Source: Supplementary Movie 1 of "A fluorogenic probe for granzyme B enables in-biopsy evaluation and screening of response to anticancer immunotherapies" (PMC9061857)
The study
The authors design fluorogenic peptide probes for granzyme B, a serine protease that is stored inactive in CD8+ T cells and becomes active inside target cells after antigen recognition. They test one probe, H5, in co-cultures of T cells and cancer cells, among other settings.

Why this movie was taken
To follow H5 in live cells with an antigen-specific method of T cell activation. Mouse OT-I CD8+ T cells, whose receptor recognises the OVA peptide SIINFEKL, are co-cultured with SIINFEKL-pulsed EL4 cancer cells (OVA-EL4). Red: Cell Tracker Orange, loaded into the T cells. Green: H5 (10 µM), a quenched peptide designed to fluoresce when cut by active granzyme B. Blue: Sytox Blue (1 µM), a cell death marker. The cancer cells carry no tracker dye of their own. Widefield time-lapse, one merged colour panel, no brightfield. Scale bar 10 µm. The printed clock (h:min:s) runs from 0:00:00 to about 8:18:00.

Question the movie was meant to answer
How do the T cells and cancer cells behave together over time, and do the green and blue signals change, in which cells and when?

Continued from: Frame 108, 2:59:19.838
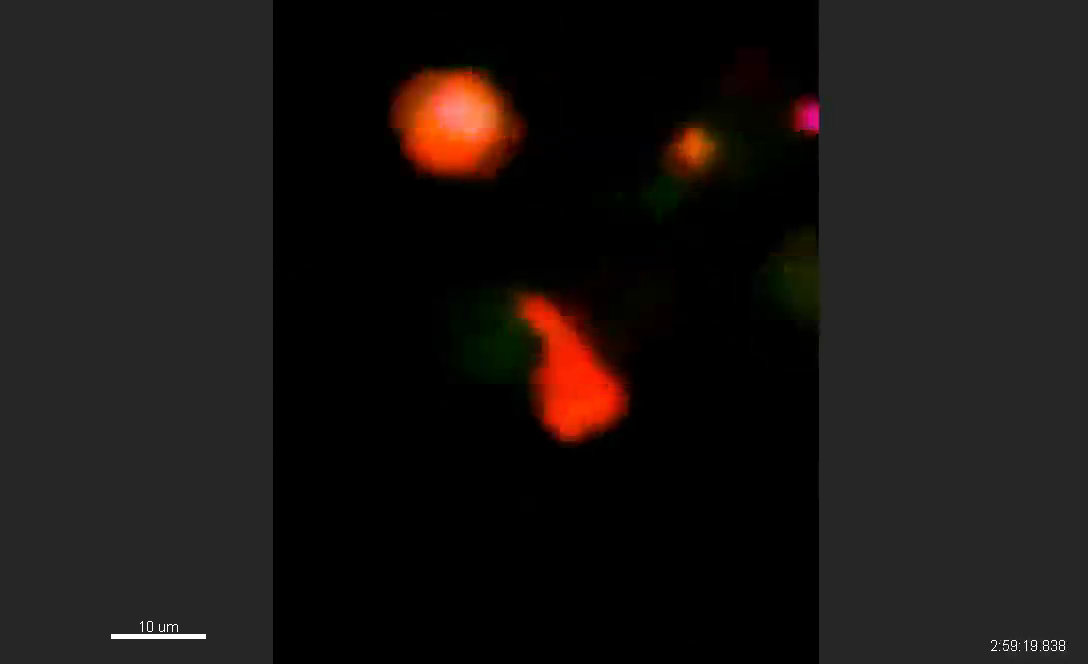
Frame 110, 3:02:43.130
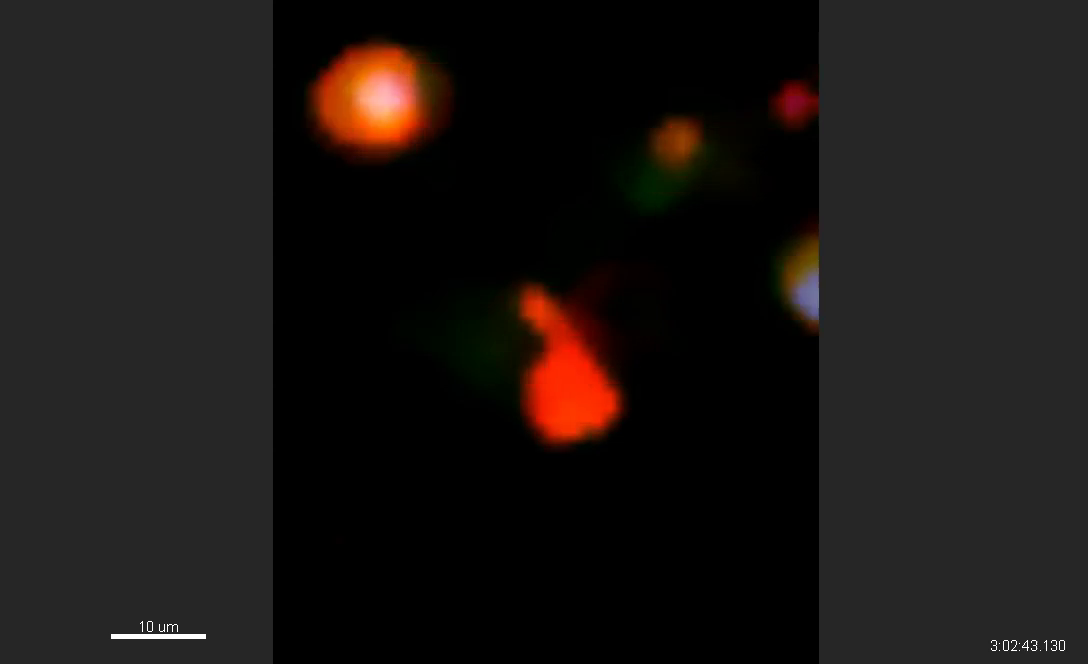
The T cell holds its polarised shape for another three minutes without travelling. Its blunt body stays in place and the process persists beside the probable EL4 target, its tip rounding slightly by 3:02. A process this stable seems more like a tether or uropod than a probing protrusion, but front and rear still cannot be assigned. The target's H5 is faint and diffuse, so neither cleavage nor membrane integrity can be judged. The dim second T cell is barely visible alongside.

The dead T cell drifts on, and its Sytox core looks compact and bright again. The diffuse core noted earlier was therefore probably tilt or focus, not progressive breakdown.

At the field edge, a body with weak H5 and tracker signal shows a bright Sytox core by 3:02, with a tracker- and H5-tinged rim. Its membrane has failed, but because it is cut off and moving into view, the moment of rupture is unknown. It could be a T cell with its own granzyme B activity, or a dead target overlapped by T cell material.

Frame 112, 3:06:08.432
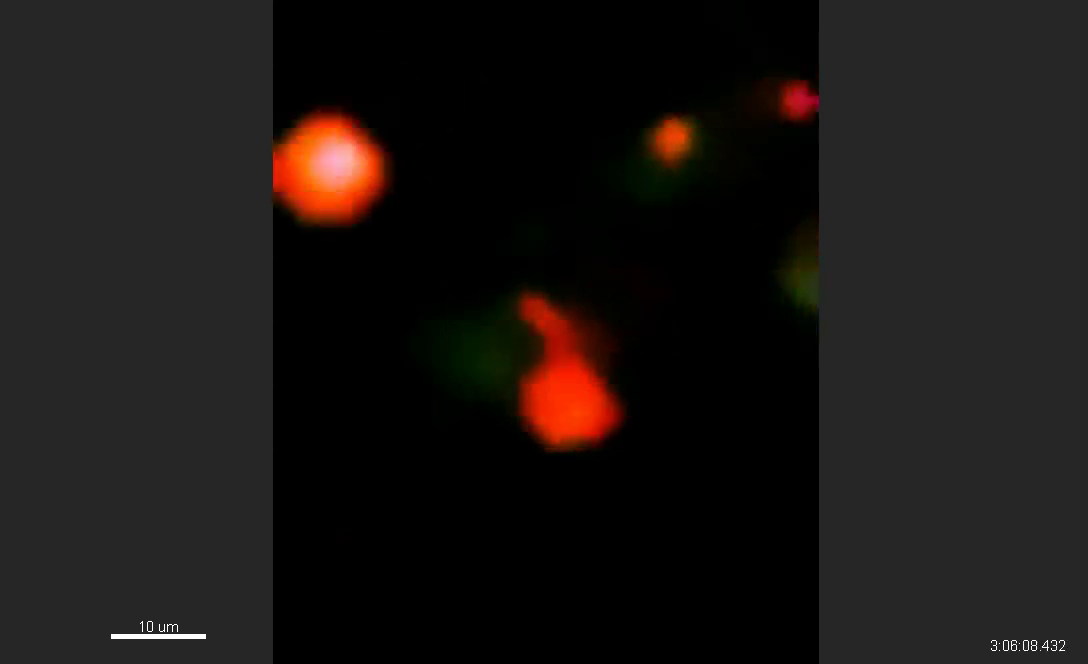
The T cell keeps its anchored, polarised shape, but its cell body rounds up while the process beside the probable EL4 target becomes thinner, dimmer and slightly bent. The process is probably narrowing as cortical actin and myosin draw material back into the body, though tilting could look similar. Its tip hardly moves, which still favours a tether or uropod over a probing protrusion. The target's H5 is slightly more visible but faint and diffuse, with no Sytox Blue, so neither cleavage nor death is shown.

The dead T cell moves about 9 µm in under four minutes while staying rounded and Sytox-cored, so it is being carried passively rather than crawling. Its signals appear doubled and offset at 3:04, probably because it moved during acquisition, so mixed tints in drifting cells are weak evidence for H5 cleavage.

The dead body at the field edge loses visible Sytox by 3:06, leaving faint H5 and tracker. It probably shifted out of view or focus, since membrane repair would not quickly clear DNA-bound dye.

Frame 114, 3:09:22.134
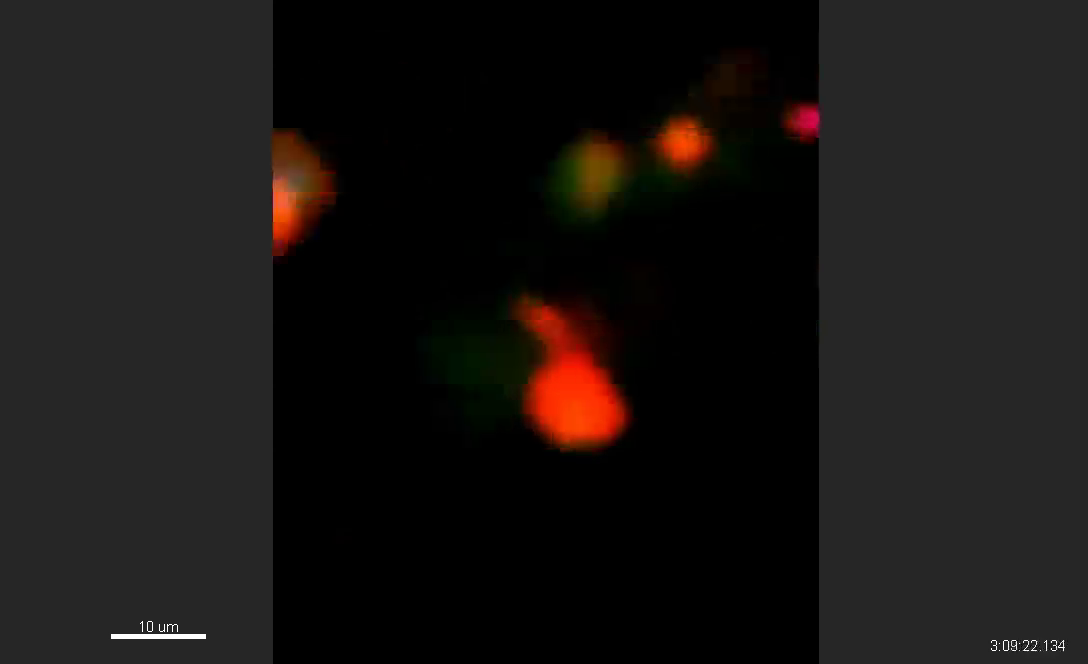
The T cell stays anchored and polarised beside the probable EL4 target, with no sign of renewed attack. Its process keeps its length and position while the tip dims and blurs slightly, so it is probably tilting rather than retracting. This again favours a stable tether. The target's H5 fades further into a diffuse haze, so neither cleavage nor membrane integrity can be judged.

In the second cluster, a body about 8 µm wide with both H5 and tracker signal appears beside the small tracker-positive body by 3:07 and sharpens by 3:09. H5 extends further to one side than tracker, which suggests an undyed cell partly overlapped by a T cell, though a moving T cell with its own H5 signal could look similar. It probably came into focus or drifted in, so this is not evidence of new cleavage. It shows no clear Sytox Blue.

The dead T cell drifts out of the field, its signals again smeared by movement, and the body at the opposite edge disappears.

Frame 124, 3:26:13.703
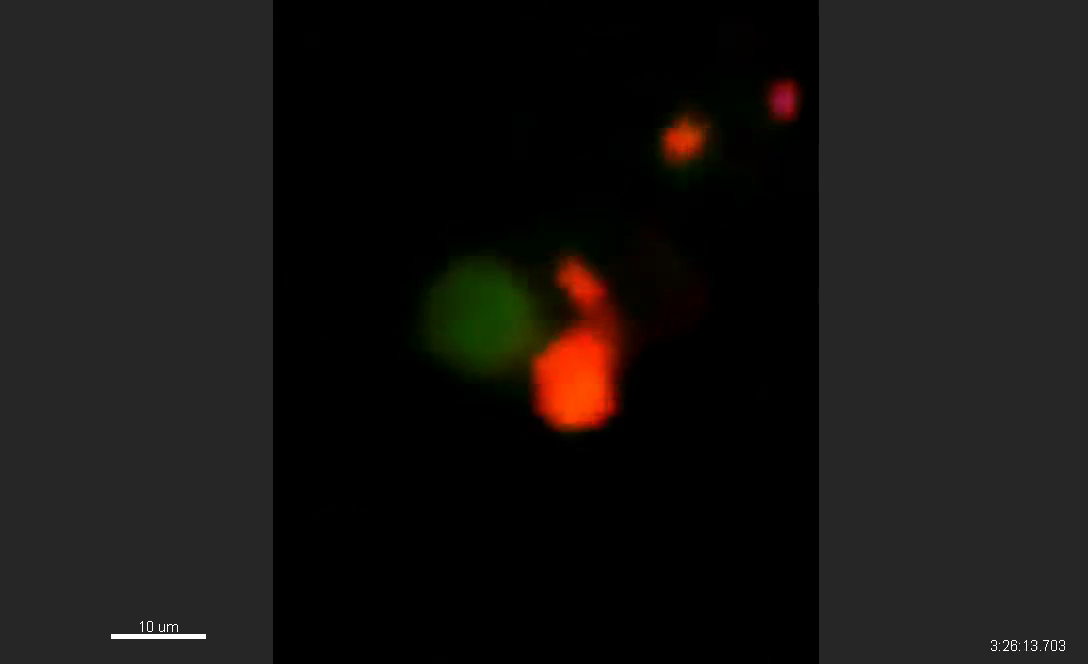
The probable EL4 target is still intact beside its T cell, about two hours after its H5 first stayed raised. H5 returns across a smooth, round body about 12 µm wide by 3:12, peaks near 3:14, dips at 3:21 and recovers by 3:26. These swings again point to focus, and the return argues that the earlier loss was not complete leakage of probe. It comes back to only about half of its level before 2:42, however, so some probe loss, bleaching or a poorer focal position remains possible. Tracker signal over the target falls further than H5, to about a third of the H5 signal from about three quarters, so less T cell overlaps it and the remaining H5 belongs to the target itself. Retained cleaved probe remains plausible, but new cleavage is not shown. The cell is clear enough again to judge: it shows no Sytox Blue, blebbing or shrinkage.

The T cell still borders the target through its main body, while its process bends, leaving a brighter, knob-like tip joined by a dim neck. By 3:26 the tip lies about 3 µm from the target, which weakens my earlier view of it as a tether to this cell. Actomyosin-driven retraction is likely, though tilt or a second T cell could contribute.

The H5- and tracker-positive body in the second cluster fades by 3:14, so it was probably only passing through focus.

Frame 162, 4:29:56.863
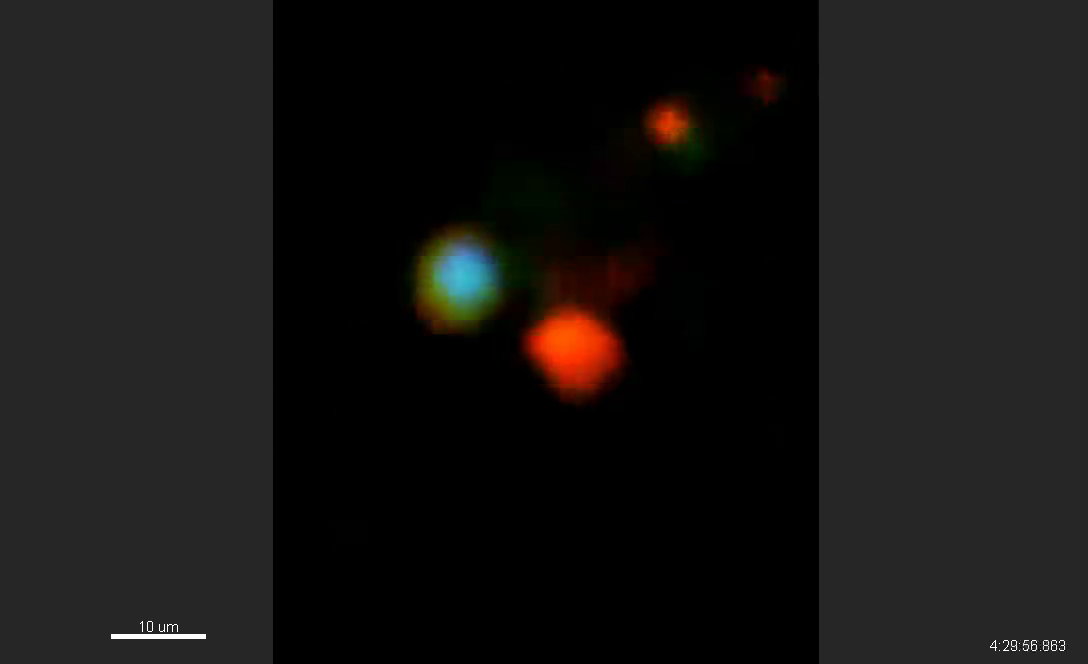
The probable EL4 target most likely reaches membrane failure here, beside the T cell. It is still round, H5-positive and Sytox-negative at 3:36. It drops from view at 3:39, returns dimly, and from 3:54 to 4:06 lies against the T cell as a fainter H5 body, narrowed from about 11 to 9 µm. A faint Sytox Blue spot about 4 µm wide first shows inside it at 4:03. After another dim spell, Sytox in the core rises about sixfold and H5 about threefold between 4:13 and 4:16, and both are strong at 4:29. This joint rise must be partly focus, so rupture can only be placed between about 3:37 and 4:03. H5 therefore precedes Sytox in what is probably one cell, as expected for granzyme B attack before late lysis.

The dead cell is about 10 µm across with a 5–6 µm Sytox core, which fits apoptotic shrinkage around a condensed nucleus. Its tracker is only about a quarter of that in the dead T cells seen earlier, so a drifted-in T cell is unlikely, but the dim spells leave identity short of proven. A faint H5 haze about 11 µm away was already visible alongside the target at 3:46, so it is another body.

The T cell loses its visible process by 3:39, by retraction or tilt, rounds up, then becomes angular. A gap of a few micrometres opens between it and the dead cell, while the dim second T cell reappears beside it.

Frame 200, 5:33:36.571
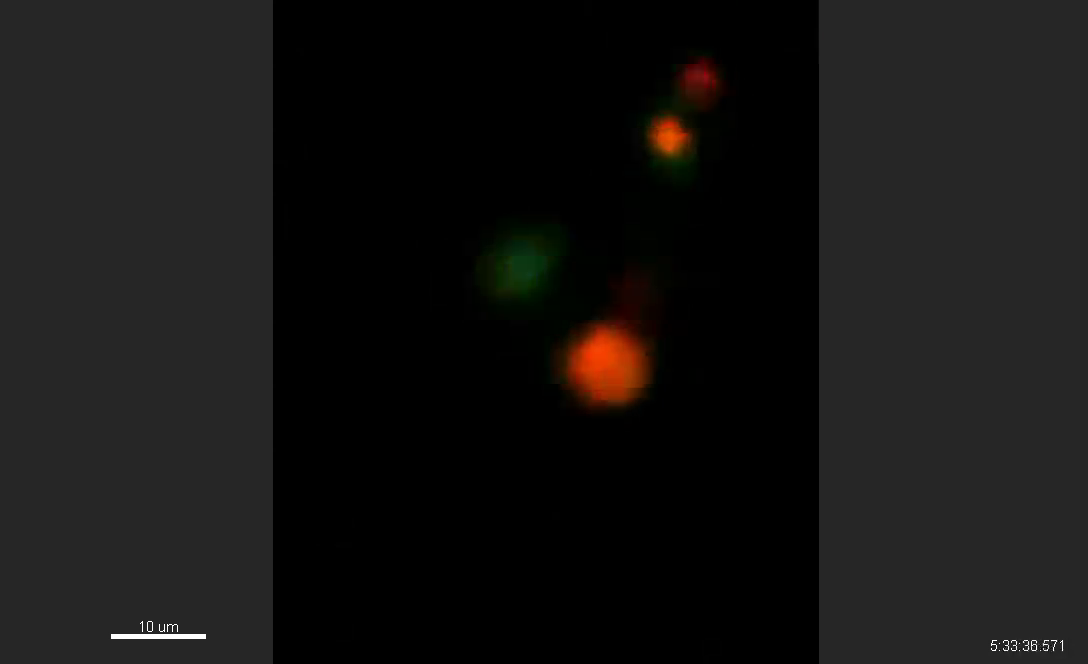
The dead cell stays beside the T cell for another hour, and its signals rise and fall together. Sytox Blue and H5 are strong until about 4:46, drop to a fraction near 4:56–4:58, and recover in part from about 5:01 to 5:31. At 5:33 both fall again within about two minutes, Sytox to near background and H5 to about half, leaving a faint H5-positive body in the same place. Nuclease digestion of DNA could release Sytox, but paired changes that reverse point to focus. This is not recovery. It also shows that a dim, out-of-focus corpse can look H5-positive and Sytox-negative, so the dim views before 4:03 cannot show that the membrane was then intact.

The separate faint H5 haze beside the dead cell persists weakly to about 4:50 and is barely visible later. Because it lay alongside the target at 3:46, it is unlikely to be the target out of focus.

The T cell changes from angular to round by about 4:51 and shifts only about 5 µm, so cortical tension probably now dominates over protrusion. It makes no clear new contact, suggesting disengagement or quiescence.

In the second cluster, weak H5 persists beside the small tracker-positive body, and its neighbour is Sytox-tinged at 4:40 and 5:11, probably a dying T cell or fragment. Small bodies with tracker and H5 drift past near 4:56–5:03.

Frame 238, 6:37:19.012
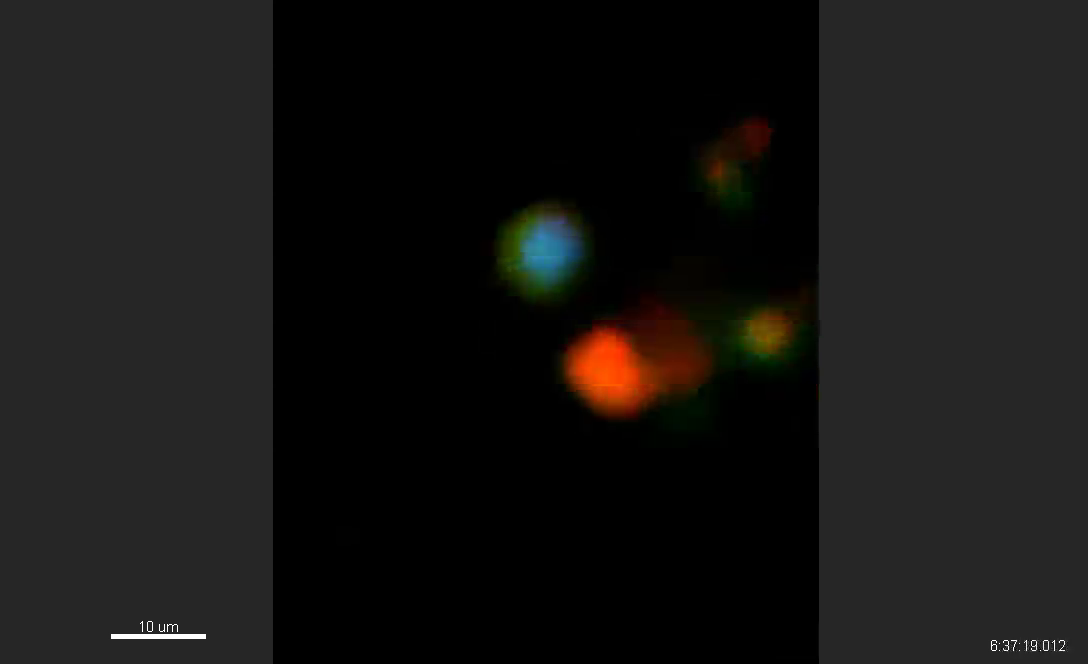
The dead cell persists beside the T cell, and its flickering again reads as focus. Its Sytox Blue core is back by 5:35, almost vanishes at 6:03–6:07, and is strong again from 6:18 to 6:37 in nearly the same place. H5 fades and returns with it. H5 is brightest over the Sytox core and weaker around it. Pure Sytox-positive debris shows only about a fifth as much signal in the H5 channel, so channel overlap explains little of this. Small cleaved probe should leak through a failed membrane, so the remaining H5 is probably bound to cell material. The dead T cells seen earlier also showed raised H5 over their nuclei, so nonspecific binding in dead cells is a real possibility. The corpse's tracker stays low, as expected for an undyed cell.

The T cell keeps its place but turns its activity away from the corpse. A dim tracker-positive lobe appears on its far side by 5:55, extends as a brighter process at 6:27, and is a broad, rounded body at 6:37. This is either renewed protrusion or, more likely now, a second T cell in contact.

Bodies with mixed H5, tracker and Sytox come and go at the field edge from 5:55, most crowded near 6:27, so they are probably drifting dead cells.

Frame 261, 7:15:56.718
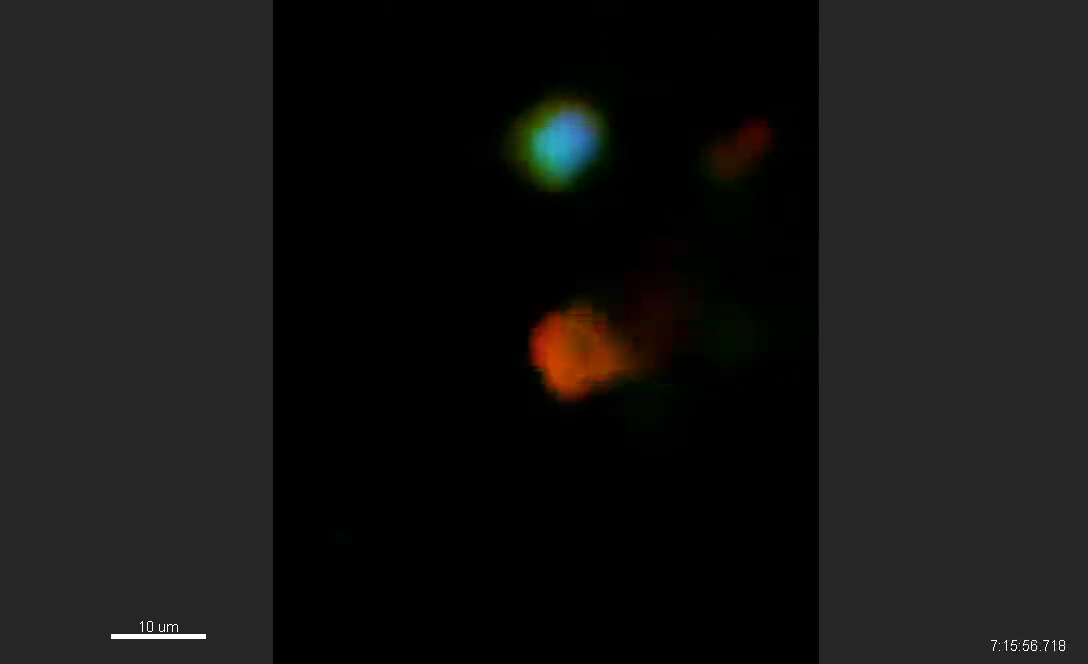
The dead cell comes away from the T cell, and the T cell itself then starts to change. The corpse moves about 11 µm, mostly between 6:44 and 6:55, and then nearly stops. It stays rounded with its Sytox Blue core and H5-positive rim, so it was probably loosely attached and carried passively. This late drift says little about which cell killed it, because it had lain beside this T cell since Sytox first appeared.

The T cell stays joined to the dim body on its far side until about 7:09. Tracker signal there curves around a darker centre, which suggests a second T cell whose nucleus holds less dye, or a T cell wrapped around an undyed target. No H5 rise marks a new hit.

Between about 7:02 and 7:15 the bright T cell loses about 40% of its tracker signal and about a third of its H5, and becomes mottled. Because both fall together, tilt or focus is the likeliest cause, though early damage is possible. No Sytox Blue appears in it, so membrane failure is not shown. Over the longer term the T cell's H5 has about doubled since 1:20 at similar tracker brightness. Its own granzyme B could do this, but a small tracker-positive body in the second cluster brightened in the same way, so gradual nonspecific probe uptake is as likely.

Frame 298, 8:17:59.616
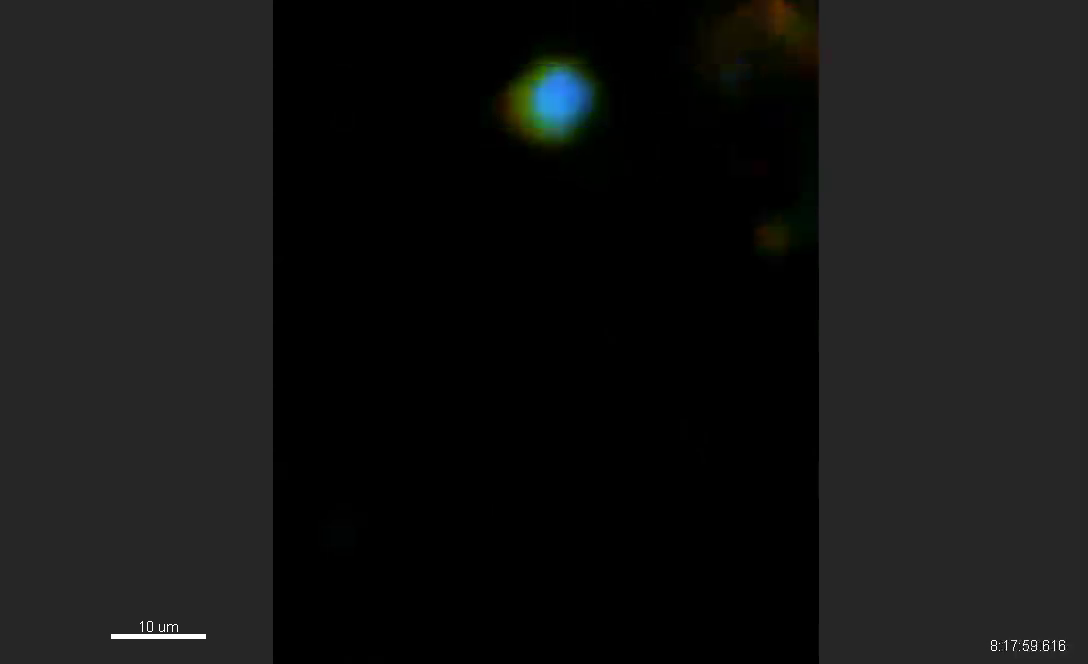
The long-resident T cell leaves the scene, while the corpse remains. At 7:26 and 7:36 the T cell is compact and angular, its tracker fairly even and its dim neighbour fading, so the mottling at 7:15 did not progress and now looks less like damage. Between 7:36 and 7:41 it dims and shifts about 4 µm. At 7:42 only a faint patch is left where it lay, and by 7:44 nothing, with no Sytox Blue-positive nucleus or remnant. Fading in place while the corpse stays sharp suggests that it detached and lifted out of focus; unseen lysis is less likely. The faint Sytox spot beside it at 7:34–7:37 is too brief to mark its death.

The dead cell drifts about 5 µm by 7:36, then settles. Its Sytox core, probably the nucleus, sits off-centre, with H5 and some tracker on the opposite side. Its H5 stays nearly level to the end while Sytox rises slightly, so there is no clear late loss of probe.

A cluster with mixed tracker, H5 and Sytox enters by about 8:01, already including dead material. The movie ends with H5 and Sytox together in a dead cell that is probably the EL4 target, its killing never directly seen.

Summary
OT-I T cells recognise SIINFEKL on H-2Kb. In other work, they then release perforin and granzyme B, and target membrane failure can follow much later. Here, Cell Tracker-positive T cells already border an undyed, probable EL4 cell at 0:00. Contacts shift and re-form, with passing H5 rises until about 1:05. At 1:25 H5 nearly doubles throughout the target, climbs to about 1:48 and stays high until 2:42. This fits retained cleaved probe, but tracker signal over the target rises and falls alongside, so focus and overlap contribute. From 2:49 the T cell polarises in place, and its process bends away from the target by 3:26. The target's H5 then swings with focus at about half its former level, and at 3:36 it is still round and Sytox-negative. After dim spells, Sytox first shows at 4:03 inside a smaller H5-positive body in the target's place, and is strong by 4:16. This corpse holds little tracker, so it is most likely the target. It moves off near 6:50 and persists to 8:17. The resident T cell is gone by 7:44. Other Sytox-positive T cells and fragments pass through.

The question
The movie largely answers how the cells behave, and partly answers what the signals mean. It shows long, repeatedly rearranged T cell contact with one probable EL4 cell. H5 in that cell is dim at 0:00, raised at 1:33, highest near 1:50–2:30, and still positive without Sytox at 3:36. Sytox Blue follows from 4:03, with rupture placed between about 3:37 and 4:03. H5 before Sytox in the same cell is therefore likely, but the dim spells stop the identity from being proven. That order fits granzyme B delivery during contact. Focus changes and the lack of a control (unpulsed EL4, inhibitor or granzyme B-deficient T cells) leave cleavage unproven. In the study's second movie, which adds brightfield, an untracked cell beside a T cell also gains H5, yet other untracked cells lying apart from tracked T cells are H5-positive too. Sytox also appears in tracker-positive T cells, as at 2:59.

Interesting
First, about two and a half hours separate the sustained H5 rise from the first Sytox signal, and the target keeps a smooth outline for most of that time. In another system, caspase-3 activity followed granzyme B activity by only about 6 min (PMC6092488). Death may have been slow, or built from several sublethal hits, as described for solid tumour cells, whereas killing of B lymphoma cells is described as yes/no (PMC8410835). Confidence is low to moderate. Tracking labelled EL4 cells in confocal stacks with a caspase-3 reporter, with and without SIINFEKL, would test this.

Second, some tracker-positive T cells become Sytox-positive, most clearly at 2:37–3:09. T cell death is likely, but its cause is unknown: handling, activation-induced death, or damage by granzyme B from itself or a neighbour. Comparing unpulsed co-cultures, T cells alone and granzyme B-deficient T cells would separate these.

Third, H5 stays in the corpse for about four hours and is brightest over its Sytox core, although small cleaved probe should leak out. Dead T cells also show more H5 over the nucleus than around it, and channel overlap from Sytox explains only a small part. Nonspecific binding in dead cells is therefore plausible, as reported for another dye-labelled peptide (PMC8110618). Persistence is fairly certain, its cause is not. Pre-cut and uncleavable probes added to cells killed without granzyme B would test this.

